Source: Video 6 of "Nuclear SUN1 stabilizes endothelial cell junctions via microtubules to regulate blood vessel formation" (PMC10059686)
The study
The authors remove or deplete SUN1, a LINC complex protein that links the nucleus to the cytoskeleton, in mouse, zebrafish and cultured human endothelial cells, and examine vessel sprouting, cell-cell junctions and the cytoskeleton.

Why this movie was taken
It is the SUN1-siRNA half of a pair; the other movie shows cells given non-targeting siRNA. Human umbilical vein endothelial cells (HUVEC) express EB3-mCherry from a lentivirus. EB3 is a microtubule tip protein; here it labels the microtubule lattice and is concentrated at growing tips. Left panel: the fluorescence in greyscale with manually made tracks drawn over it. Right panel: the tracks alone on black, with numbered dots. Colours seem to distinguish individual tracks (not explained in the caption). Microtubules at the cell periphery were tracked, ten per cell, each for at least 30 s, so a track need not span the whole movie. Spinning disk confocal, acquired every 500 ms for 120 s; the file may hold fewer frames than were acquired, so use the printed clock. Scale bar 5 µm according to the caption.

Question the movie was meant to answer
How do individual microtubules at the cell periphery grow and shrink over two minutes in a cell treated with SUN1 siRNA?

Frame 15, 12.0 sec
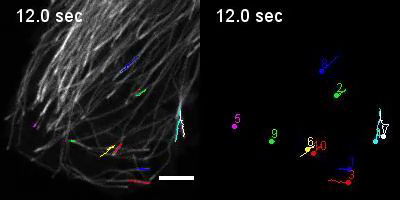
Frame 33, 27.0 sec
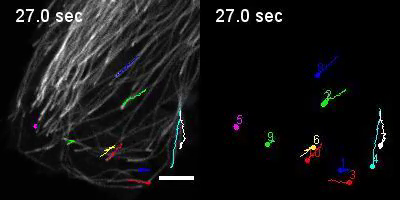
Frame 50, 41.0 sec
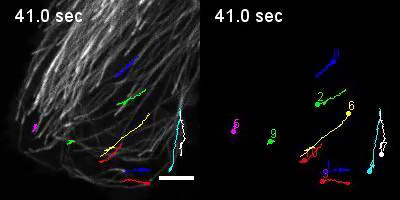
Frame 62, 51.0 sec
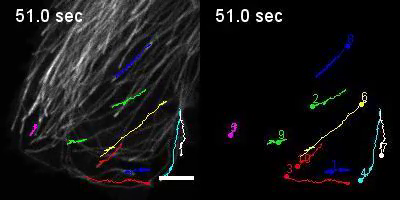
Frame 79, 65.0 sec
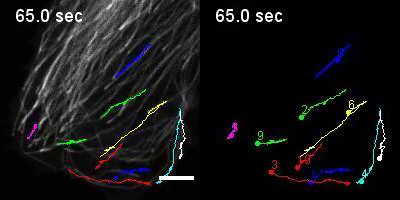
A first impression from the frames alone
Several shrinkage stops occur where another microtubule crosses or lies alongside. Frames: tip 10 shrinks almost 8 µm, passes tip 6's old (now empty) path, stops at about 108 s where it meets tip 6's newer path, and regrows. Tip 4 holds and is rescued where an untracked EB3-rich microtubule crosses. Tip 6's first short retreat, by 4.5 s, also ends close to tip 10's end. Established: damaged or repaired lattice, and some crossover contacts, can hold GTP-tubulin and promote rescue elsewhere. Inference: contacts may set how far ends shrink at this edge. Stopping at the occupied path and not at the vacated one is what a contact effect predicts. The mesh is dense, so many random points would also lie near a filament.

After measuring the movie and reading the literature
Do crossings stop shrinking microtubules? Not shown here
In one cell some shrinking microtubules stop near another filament, but 14 of 16 scored crossings were passed without a stop close by, so a crowded network explains the match about as well as any effect of contact.

What could not be tested comes first. The two most persuasive cases, tips 4 and 10, stop where drawn tracks hide the fluorescence, so their stops could not be scored. The control movie was judged by eye only. Filament cutting and tubulin labelling need new experiments.

Microtubules shrink and sometimes regrow part way back, a switch called rescue. The first reader saw several rescues in this SUN1-depleted endothelial cell beside another microtubule and suggested that contact sets where shrinkage stops.

The named coincidences are mostly there. Tip 10 shrinks 10.9 µm and turns at 108.5 s on microtubule 6's drawn path; ten seconds later, with the yellow track gone, a filament is visible there. Tip 4 turns at about 98.5 s within roughly 0.5 µm of an untracked EB3-rich filament. Tip 6's first retreat ends 0.9 µm from tip 10, in a crowded strand.

One part of the argument fails. Tip 10 was said to ignore the vacated path, yet it slowed there from 0.93 to about 0.37 µm/s and then sped up. The retreat therefore does not contrast occupied with empty paths.

The key test is whether stops are special along their own retreats. I took all eight SUN1 retreats over 1.5 µm and scored crossing filaments as each tip passed; the score separates visible crossings from empty spots. Of 16 crossing peaks, on five retreats, 14 were passed 0.57 µm or more before the stop, 11 of those at or above the median retreat speed. Tip 6 ran through a plain crossing at 0.72 µm/s. A strong rule that ends stop at crossings is therefore contradicted in this cell.

Some numbers lean the other way. The six scored stops rank 0.63 on average (p = 0.06); two lie within 0.3 µm of a crossing peak; four of eight retreats slow as crossing score rises, while two do not change and two speed up. One stop that looks open by eye scores at threshold. Retreats head inward, where density may raise end scores, but I did not correct for that.

In the control, one of two rescues had no visible crossing filament.

I favour chance proximity in a crowded array, at about 65%, and give a weak contact effect about 20%. Cause and SUN1 dependence are untested. Figure 5 and its supplement 2, and the passages read, do not report rescue position. Rescue at repaired lattice is already described in the nearest paper opened; the closest one I remember could not be opened.

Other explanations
1. Contact or crossing repair modestly raises rescue probability. For: p = 0.06 lean, tips 4 and 10, 2 of 6 scored stops near a peak, slowing in 4 of 8 retreats. Against: 14 of 16 peaks passed; slowing absent or reversed in the other 4. About 20%, mechanism untested.

2. Tracking uncertainty: tip 10's end becomes hard to follow where it meets MT6, so the turn is partly where the hand click moved. For: overlay and merging filaments. Against: the dot moves back steadily for 10 s over 1.8 µm. About 10%, for tip 10 only.

3. A shared fixed cause such as adhesion, cortex, curvature or local density. One channel, untested. About 5%.

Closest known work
Nearest opened: PMC10022682 (review, by keyword). Same: states that GTP-tubulin islands at repair sites can serve as rescue sites in shrinking microtubules, citing Dimitrov 2008, Aumeier 2016, de Forges 2016. Differs: no passage seen tests crossings. What would be left as new is crossing-linked rescue in endothelial cells, and that is not shown here.
PMC7280784 (opened by keyword): CLASP promotes lattice repair and rescue in vitro; laser damage, no crossing passage returned.
PMC13229199 (opened by keyword): spastin-made GTP islands promote rescue; enzyme, not contact.
PMC3260198 (abstract opening only): engineered islands cause rescue in vitro.
Not opened: Aumeier 2016, PMC5045721 (not in the open collection) and de Forges 2016 (not found). From memory these may link rescue to crossings or stress; a lead, not a test.

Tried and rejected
Crossing score at the stops of tips 4 and 10: no valid pixels under the overlay. First ridge script failed on a library option. Cyan tint near tip 4 looked like a track jump; the track panel shows no such line, so it is colour bleed. Distance-to-crossing test at 2, 4, 7 px: 4 of 6 stops pass against 3.0, 3.4 and 3.7 expected, so it does not discriminate. Automatic traces of tracks 1, 3, 4 and 10 jumped to like colours and were redone. Not done: a score in Video 5, distance to parallel neighbours, a correction for density rising inward.

